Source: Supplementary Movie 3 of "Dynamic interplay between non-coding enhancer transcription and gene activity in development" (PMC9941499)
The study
The authors film living Drosophila embryos to see a reporter gene and non-coding transcription at its enhancer at the same time in single nuclei, and ask whether and how one affects the other.

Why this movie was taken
It compares two synthetic loci, each with a yellow reporter gene (MS2-tagged) and a snail shadow enhancer carrying a transcription start site and PP7 repeats. Enhancer transcription runs towards the gene (Convergent, top) or in the same direction as the gene (Tandem, bottom). Magenta: PP7, nascent enhancer RNA (mCherry-PCP). Green: MS2, nascent reporter RNA (MCP-GFP). Grey: nuclei (His2Av-eBFP2). Judging by colour, the left panels show PP7 and the right panels MS2 for the same embryo. Ventral view, anterior left. Maximum projections of 18 planes 0.6 µm apart, about 16.8 s per frame, from entry into nuclear cycle 14 (0 min) to 50 min. Scale bar 30 µm.

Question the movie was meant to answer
Does the direction of enhancer transcription relative to the gene make a difference to PP7 and MS2 signals, and if so, when and in how many nuclei?

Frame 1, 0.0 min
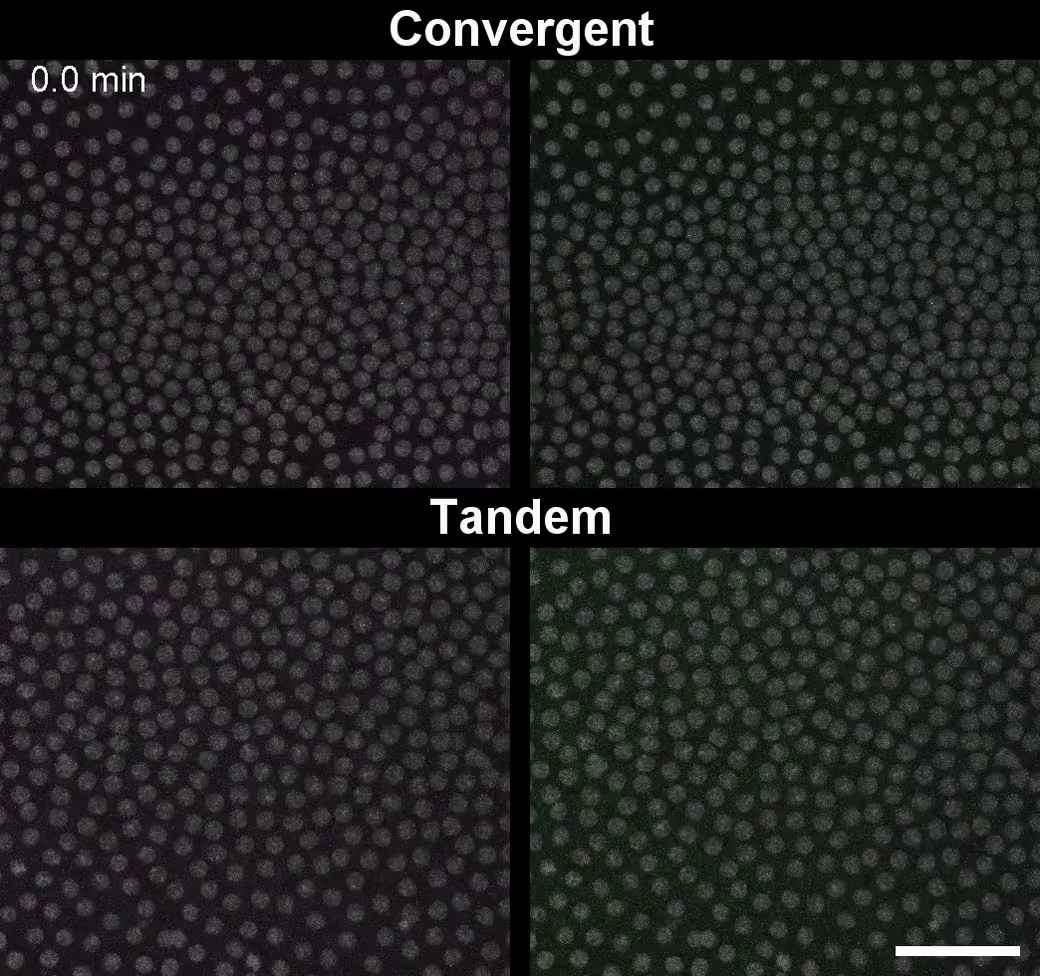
These are two syncytial Drosophila embryos, whose nuclei share one cytoplasm beneath the ventral surface and have just left the thirteenth division. From earlier work, maternal Dorsal enters ventral nuclei and, with Twist, binds the snail shadow enhancer, which then drives its target promoter in the presumptive mesoderm. Here that enhancer also carries its own start site, so polymerase can transcribe both enhancer and yellow reporter. Nascent PP7 and MS2 stem-loops gather mCherry-PCP and MCP-GFP, so an active locus should appear as a spot in its nucleus, its brightness following the number of tagged transcripts still attached to polymerase.

For enhancer transcription to run toward the gene and against it, the enhancer must lie downstream of yellow. Convergent polymerases could then meet reporter polymerases head-on, while tandem ones, if the enhancer keeps that place, run away from the gene. Either kind could also dislodge activators if it crosses the enhancer: in other Drosophila transgenes, transcription through an enhancer suppresses it whichever way the enhancer faces, whereas transcription directed away from it does not [PMC3852481]. The two loci thus help to separate collision from disturbance of the enhancer itself.

At present both loci appear silent: His2Av marks small, round, closely spaced interphase nuclei, but no clear PP7 or MS2 spots stand out, and coat protein gives only diffuse background. That fits mitosis having cleared elongating polymerases, with too few new transcripts yet to detect. Both genotypes therefore start from a similar baseline, and no effect of direction can be judged yet.

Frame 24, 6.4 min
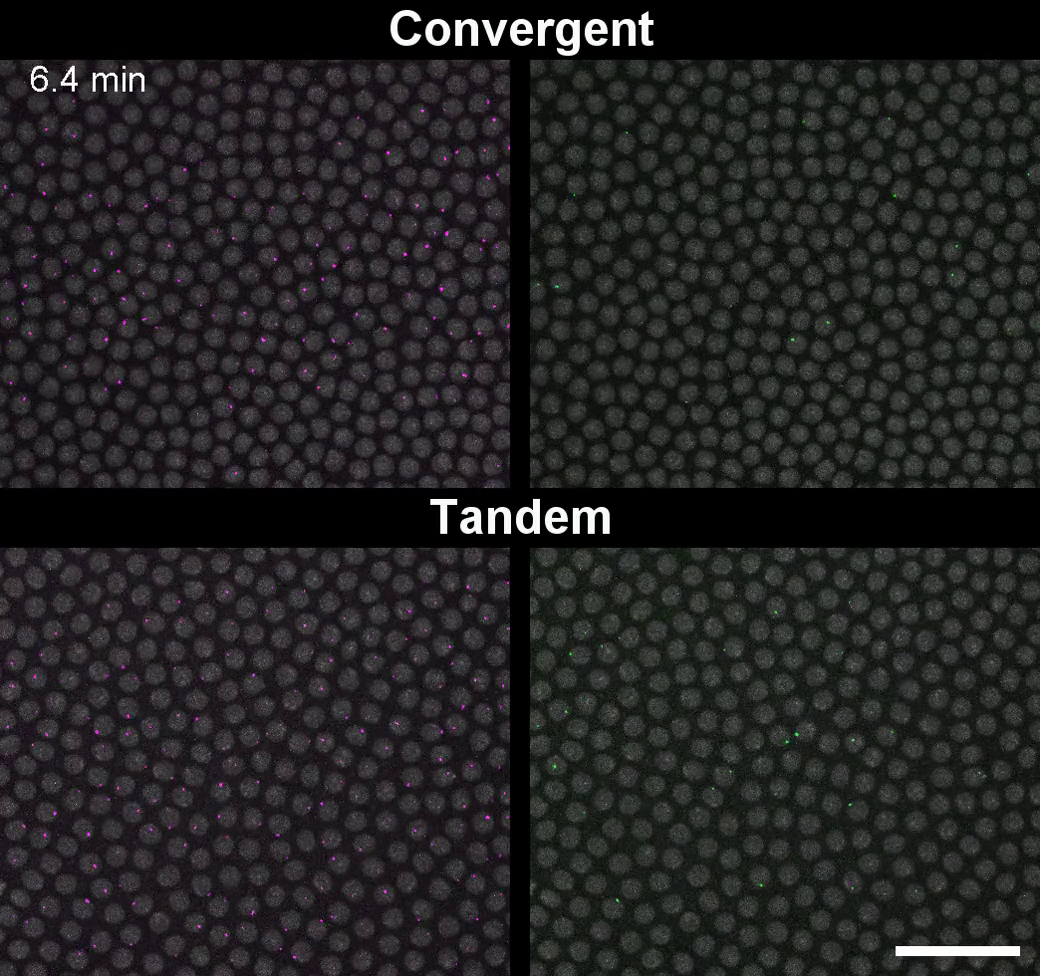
The snail shadow enhancer is now being transcribed in about a third of Convergent nuclei and nearly half of Tandem nuclei, far more than have switched on the reporter gene. The first lasting PP7 spots appear near 2 min in both embryos and multiply from about 3 min, reaching sixty nuclei at about 3.9 min in Tandem and 4.5 min in Convergent, as more polymerases probably load behind the first. With one embryo each, that small offset could be staging. In Convergent the active nuclei form a broad band that leaves both lateral edges mostly silent, consistent with Dorsal and Twist input to the mesoderm.

Reporter transcription is sparse: MS2 marks about a dozen Convergent and twenty Tandem nuclei. The earliest Convergent genes fire by about 1.7–2 min, as early as PP7, so the genes are fewer rather than uniformly later. The enhancer's own start site lies beside the bound activators and may fire readily, whereas the yellow promoter must also receive their signal. Promoter competition, disturbance of the enhancer by passing polymerases, or different detection of the two tags could also explain the gap. In both embryos more than half of the MS2 spots coincide with PP7, so in this first wave one locus can apparently make both RNAs in either geometry, unless unresolved sister chromatids make one each.

The nuclei have swollen, as expected when chromatin decondenses and nuclear import resumes.

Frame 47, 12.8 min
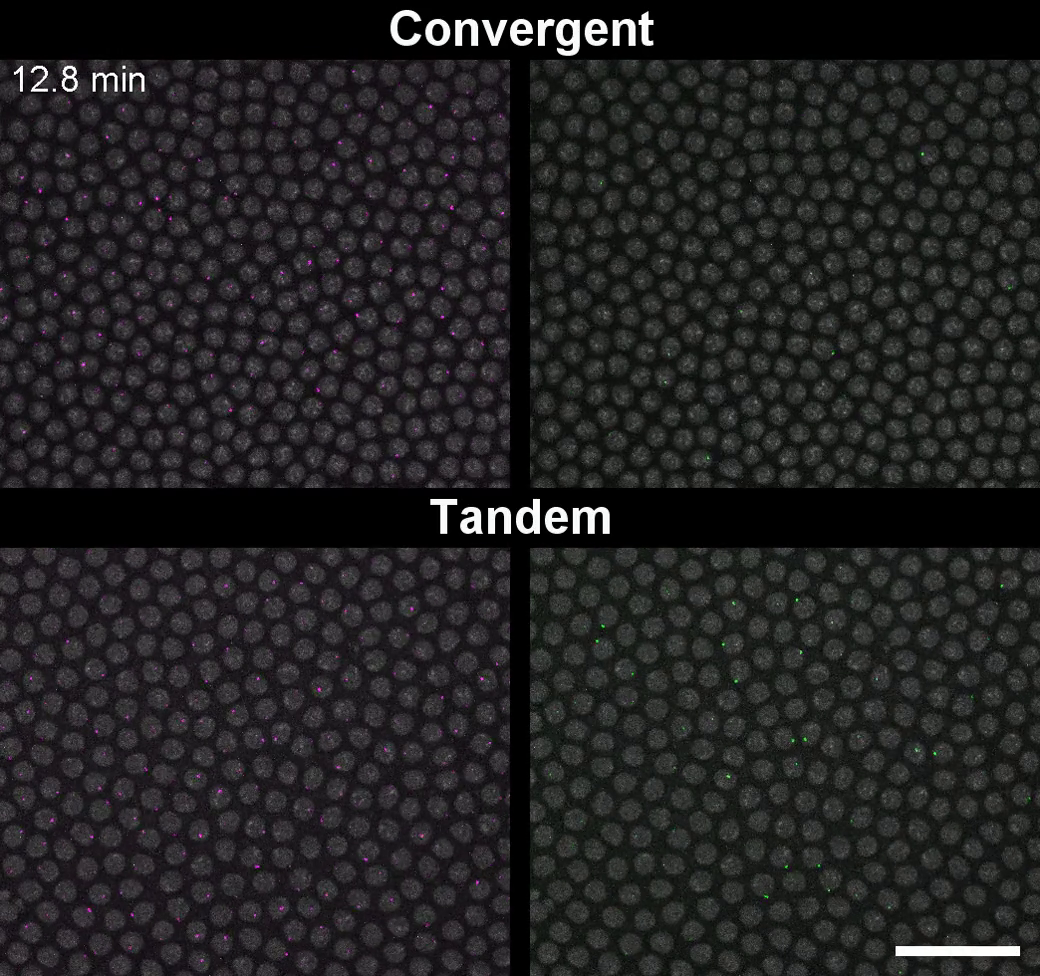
The two geometries are diverging in reporter output while the enhancer start site stays active in both. In Tandem, MS2 spreads to nearly forty nuclei by about 11 min and still marks close to thirty; one neighbouring pair stays lit through most of the interval while other nuclei join, suggesting sustained or repeated reloading of the yellow promoter. In Convergent, most early MS2 spots fade by about 9.5 min, and only about seven, mostly in different nuclei, are present now.

PP7 first spreads further, to about 150 Tandem and 130 Convergent nuclei at 8–10 min, then eases to roughly 110 in each, with dimmer Convergent spots than at 6.4 min. Convergent's reporter loss is therefore not enhancer silence. Head-on polymerases could be dislodging reporter polymerases or disturbing promoter firing, and polymerases crossing the enhancer could be displacing its activators. One embryo each leaves variation or staging possible.

Tandem is not an unimpaired gene, however. In the study's companion embryo without an enhancer start site (Supplementary Movie 1), MS2 marks about a quarter of nuclei at this age, against about a tenth in Tandem and a fiftieth in Convergent. Both directions probably weaken the reporter, Convergent more.

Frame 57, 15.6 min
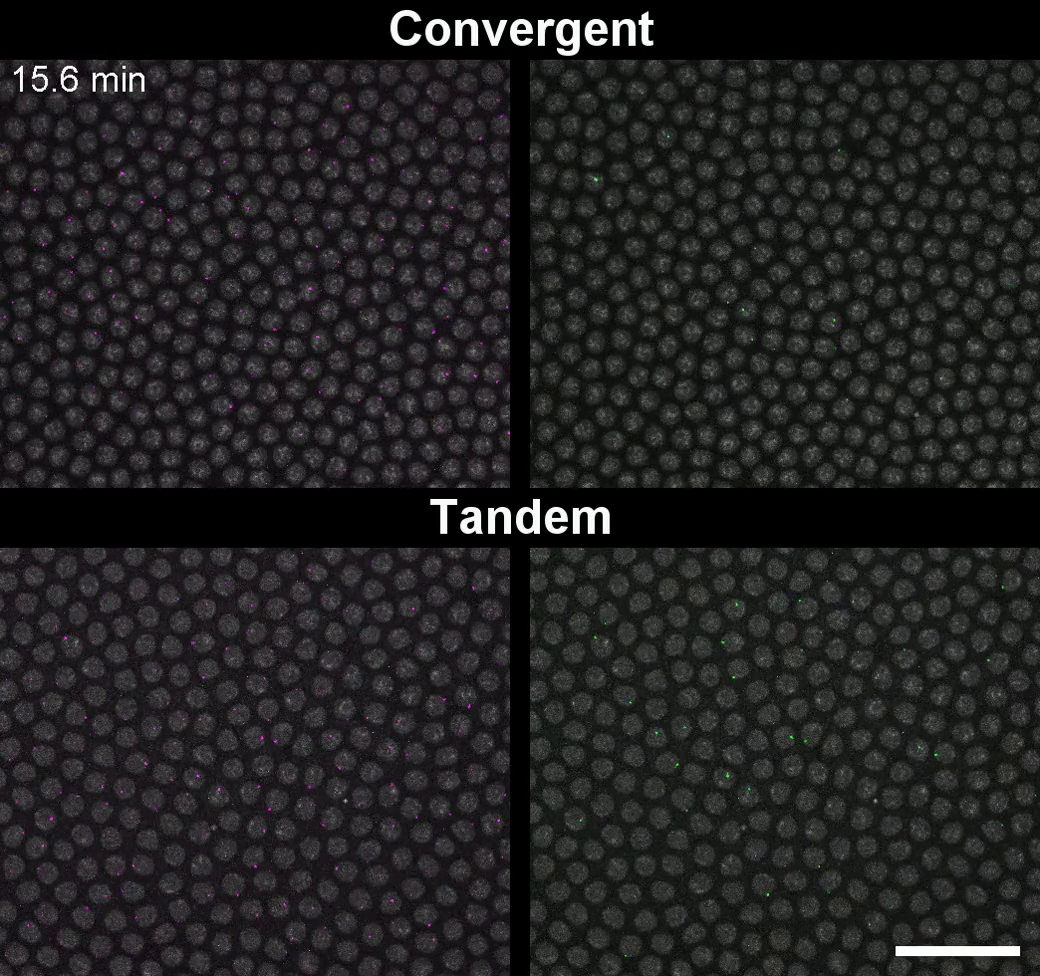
Enhancer transcription is ebbing in Tandem but barely changes in Convergent, while reporter transcription stays more widespread in Tandem. PP7 falls from a little over 100 to about 80 Tandem nuclei in three minutes, so departing enhancer polymerases there are probably not being fully replaced; Convergent keeps about 100. Diffuse mCherry-PCP is similar in the two embryos, so bleaching would not explain the difference.

In Tandem, MS2 still marks roughly two dozen nuclei. Several, including the neighbouring pair noted earlier, have stayed lit throughout, which favours continued polymerase loading over one brief burst. That pair and about a dozen other MS2-positive nuclei also carry PP7 at matching positions, well above the roughly one in three nuclei that carry PP7 overall. A single locus can therefore apparently sustain both kinds of transcription when the polymerases travel the same way, unless sister chromatids divide the work.

In Convergent, about nine nuclei show MS2. One toward the anterior switches on at about 13 min, becomes the brightest, and has no PP7 partner. Two or three others do carry PP7 at the MS2 position, about as often as Convergent nuclei in general. The gene therefore can fire in this geometry, but rarely, and its active loci show neither strict exclusion of enhancer transcription nor the association seen in Tandem. Head-on interference could explain the rarity, as could loss of activators from the enhancer.

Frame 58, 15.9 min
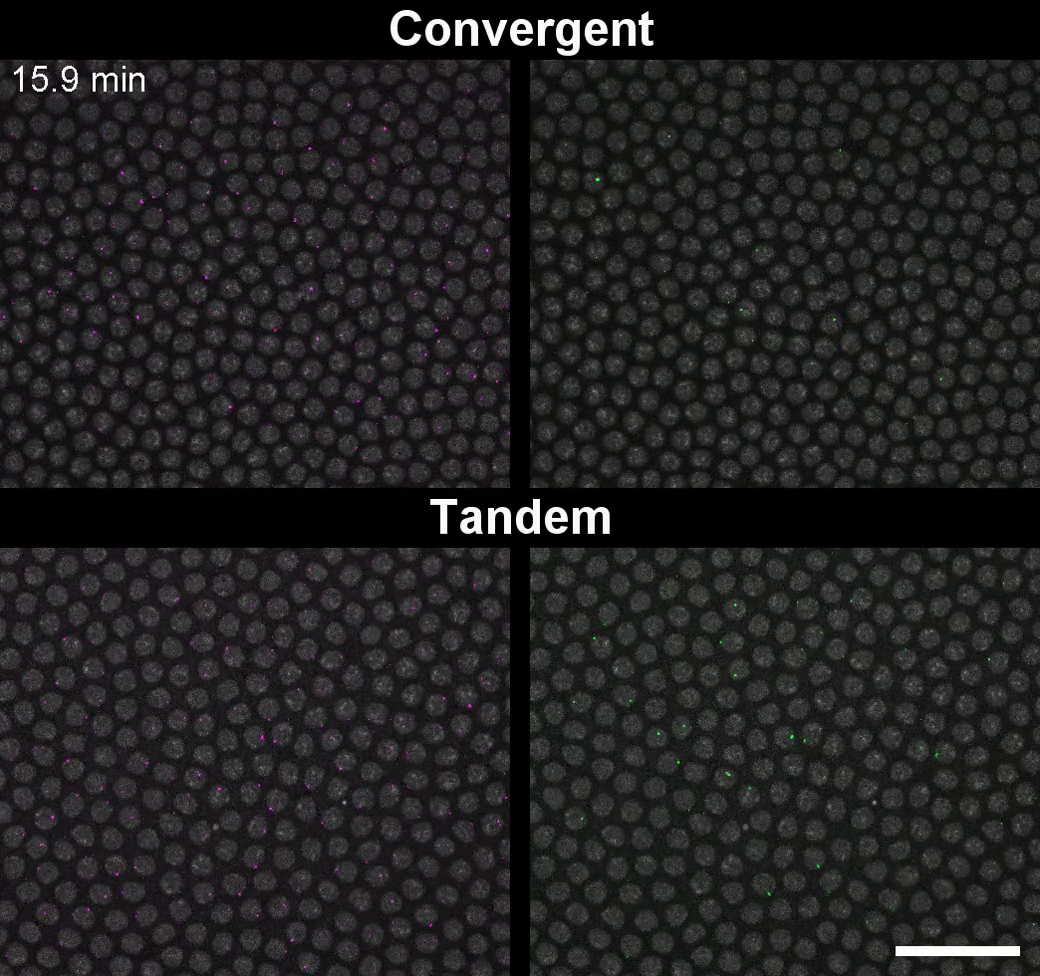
Neither locus changes its transcriptional state over this single 17-second step. Polymerase in these embryos elongates at roughly 1.5 to 3 kb per minute in other studies, so it would cover under 1 kb in this time. Most tagged transcripts at a busy locus should therefore stay attached.

Accordingly, Convergent's anterior MS2-positive nucleus remains lit without PP7 at its position, and several weaker ones persist, two of them with PP7 at the matching site. A faint MS2 spot in a posterior nucleus could be a new initiation, but one frame cannot separate that from noise or a locus shifting in depth. In Tandem, MS2 still marks about twenty nuclei, and over half of them again carry PP7 at the same position.

Tandem's wider reporter activity and its co-active loci thus hold. Overlap is less common in Convergent but not absent, so this step gives no evidence that head-on transcription makes the two RNAs mutually exclusive, and the numbers are too small to say more.

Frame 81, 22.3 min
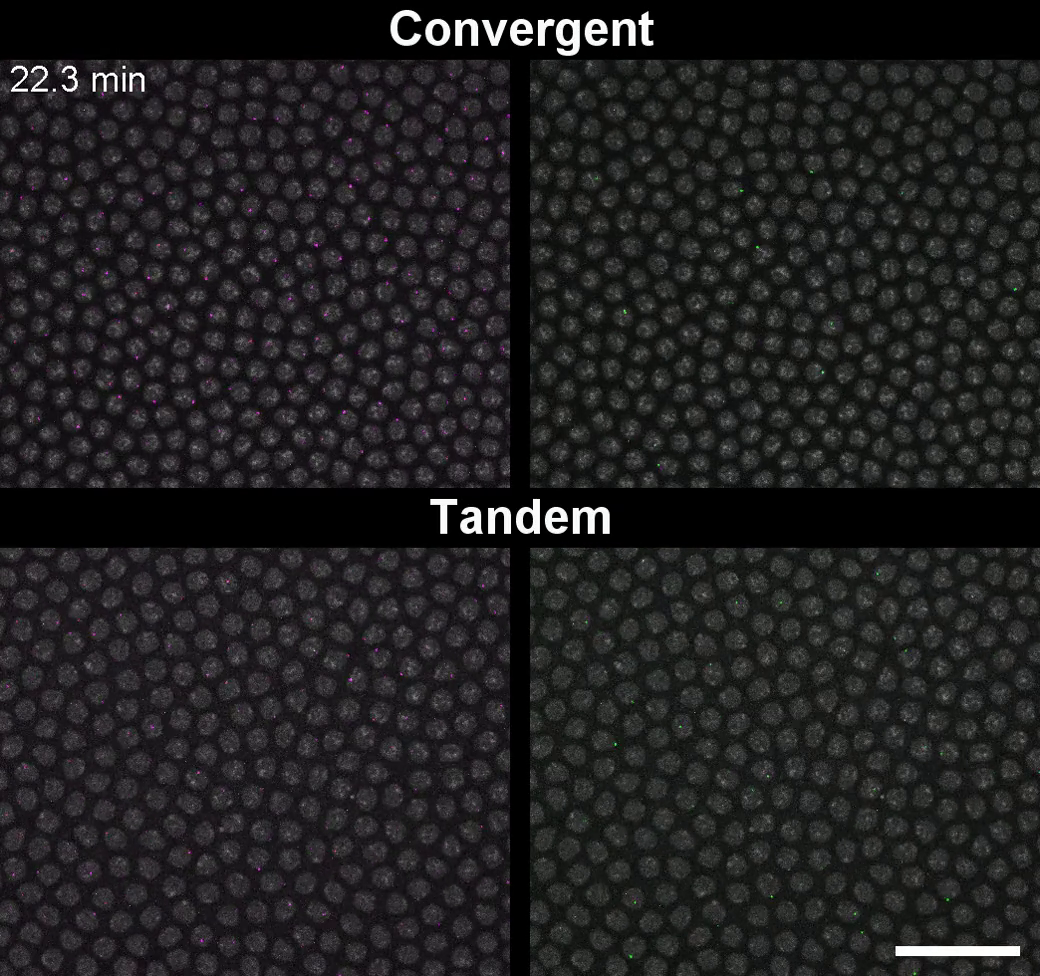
Enhancer transcription is now falling in Tandem alone: its PP7-positive nuclei drop by nearly half, to about 45, while Convergent still fires in about 110. Bleaching would not explain that contrast, because diffuse mCherry-PCP remains similar in the two embryos, although imaging depth or embryo age might contribute. Head-on polymerases are evidently not shutting down Convergent's enhancer start site.

Reporter loci are turning over in both geometries. Convergent's anterior MS2-positive nucleus stays strongly lit through about 18 min, then drops to a faint trace by 19 min, and PP7 appears at the same site from about 21 min, as if the locus has passed from mostly gene to mostly enhancer transcription. A more central gene comes and goes. This suggests bursts of a few minutes, with reloading stopping and the last transcripts released.

In Tandem, the brightest long-lit nuclei also fall silent, including the neighbouring pair, while others switch on, among them an anterior one lit from about 20 min. Tandem still has more MS2-positive nuclei, roughly eighteen mostly weaker ones against ten, so its reporter advantage is narrowing. Its gene has not risen as its enhancer transcription falls.

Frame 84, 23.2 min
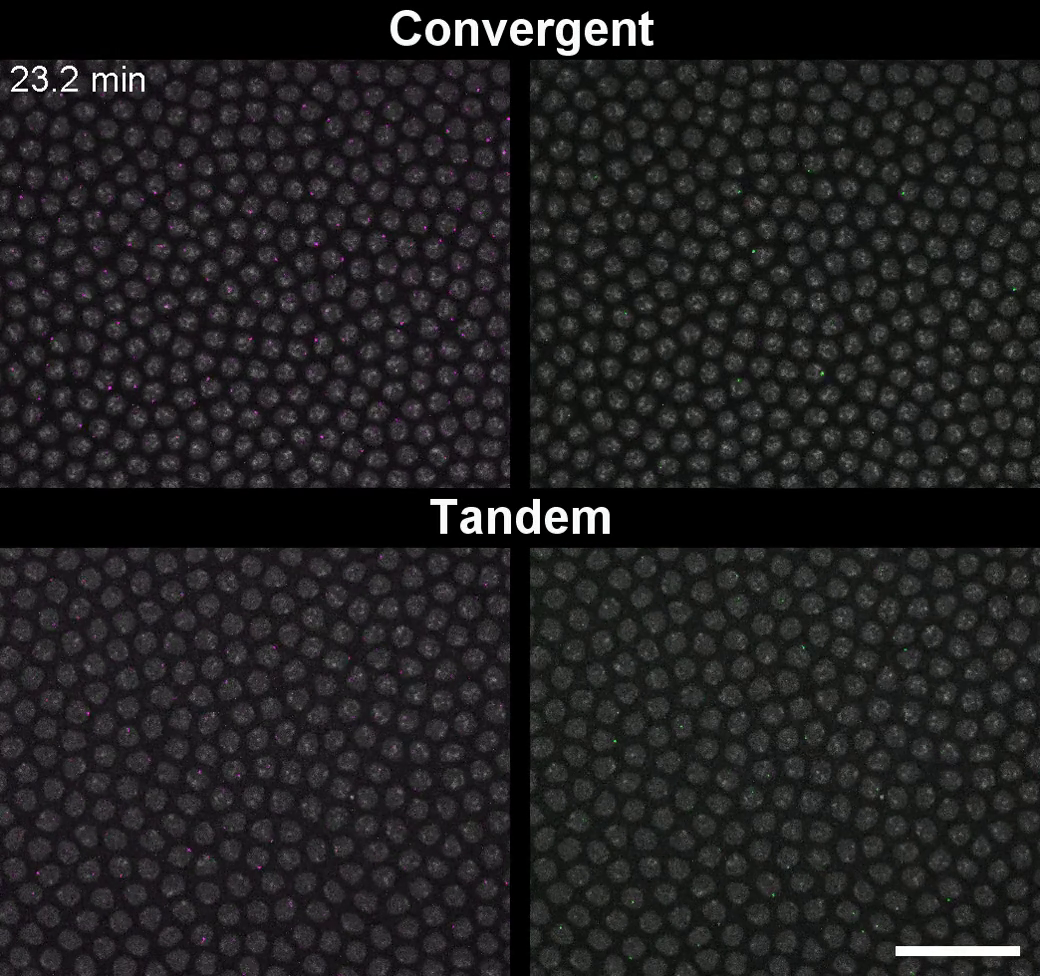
Individual loci keep switching under otherwise steady population activity: in under a minute the contrast from 22.3 min holds, with PP7 in about 110 Convergent nuclei and about 40 Tandem ones.

In Convergent, a central nucleus and a more posterior one keep transcribing the reporter, the latter brightening, as if polymerases are loading faster than transcripts leave. Two more nuclei switch on, one faint at 22.6 min and clear by 22.9 min, the other from 22.9 min. The second carries PP7 at the matching position, seen from 22.6 min. In all, about three of the ten MS2-positive loci coincide with PP7, close to the share of all Convergent nuclei that carry PP7. This argues against strict mutual exclusion under head-on transcription, although sister chromatids could each make one RNA unresolved from the other.

In Tandem, the anterior MS2-positive nucleus remains lit while several others fade and a few weak ones appear. Its reporter lead is now slight, with no sign that reduced enhancer transcription boosts the gene.

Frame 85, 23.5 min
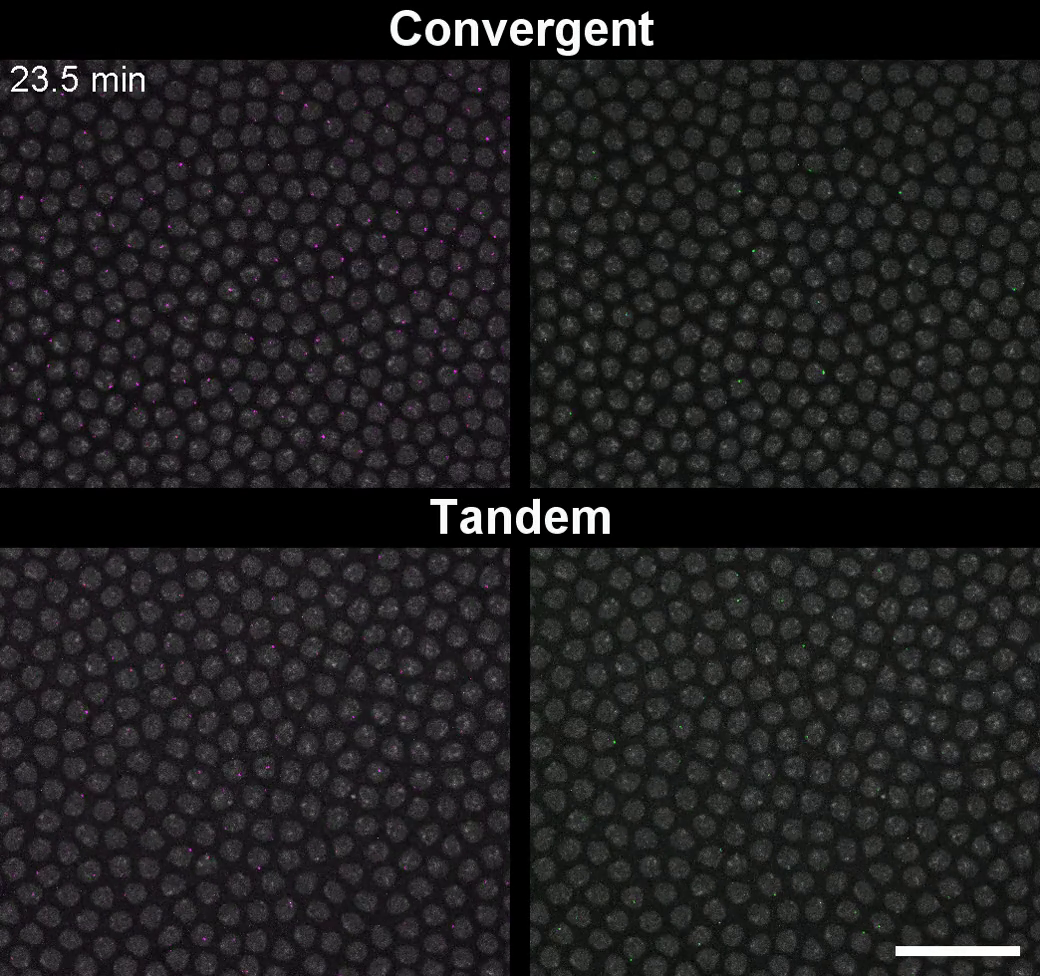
Neither locus changes its overall state over this single 17-second step, as expected if most nascent transcripts remain attached to polymerase. In Convergent, the MS2-positive nuclei from 23.2 min nearly all stay lit, including the central and more posterior ones, so these loci are still mid-burst. The nucleus noted for carrying PP7 at its MS2 position keeps both signals. That persistence makes a chance flicker less likely, although unresolved sister chromatids could still explain it, and most other Convergent MS2 spots lack an obvious PP7 partner.

In Tandem, the anterior MS2-positive nucleus dims, which could be the start of transcript release or just a small shift in depth. Another nucleus still shows MS2 and weak PP7 together, so falling enhancer transcription has not ended co-activity there. PP7 remains sparser than in Convergent, whose smoother His2Av texture probably reflects imaging rather than sudden chromatin reorganisation.

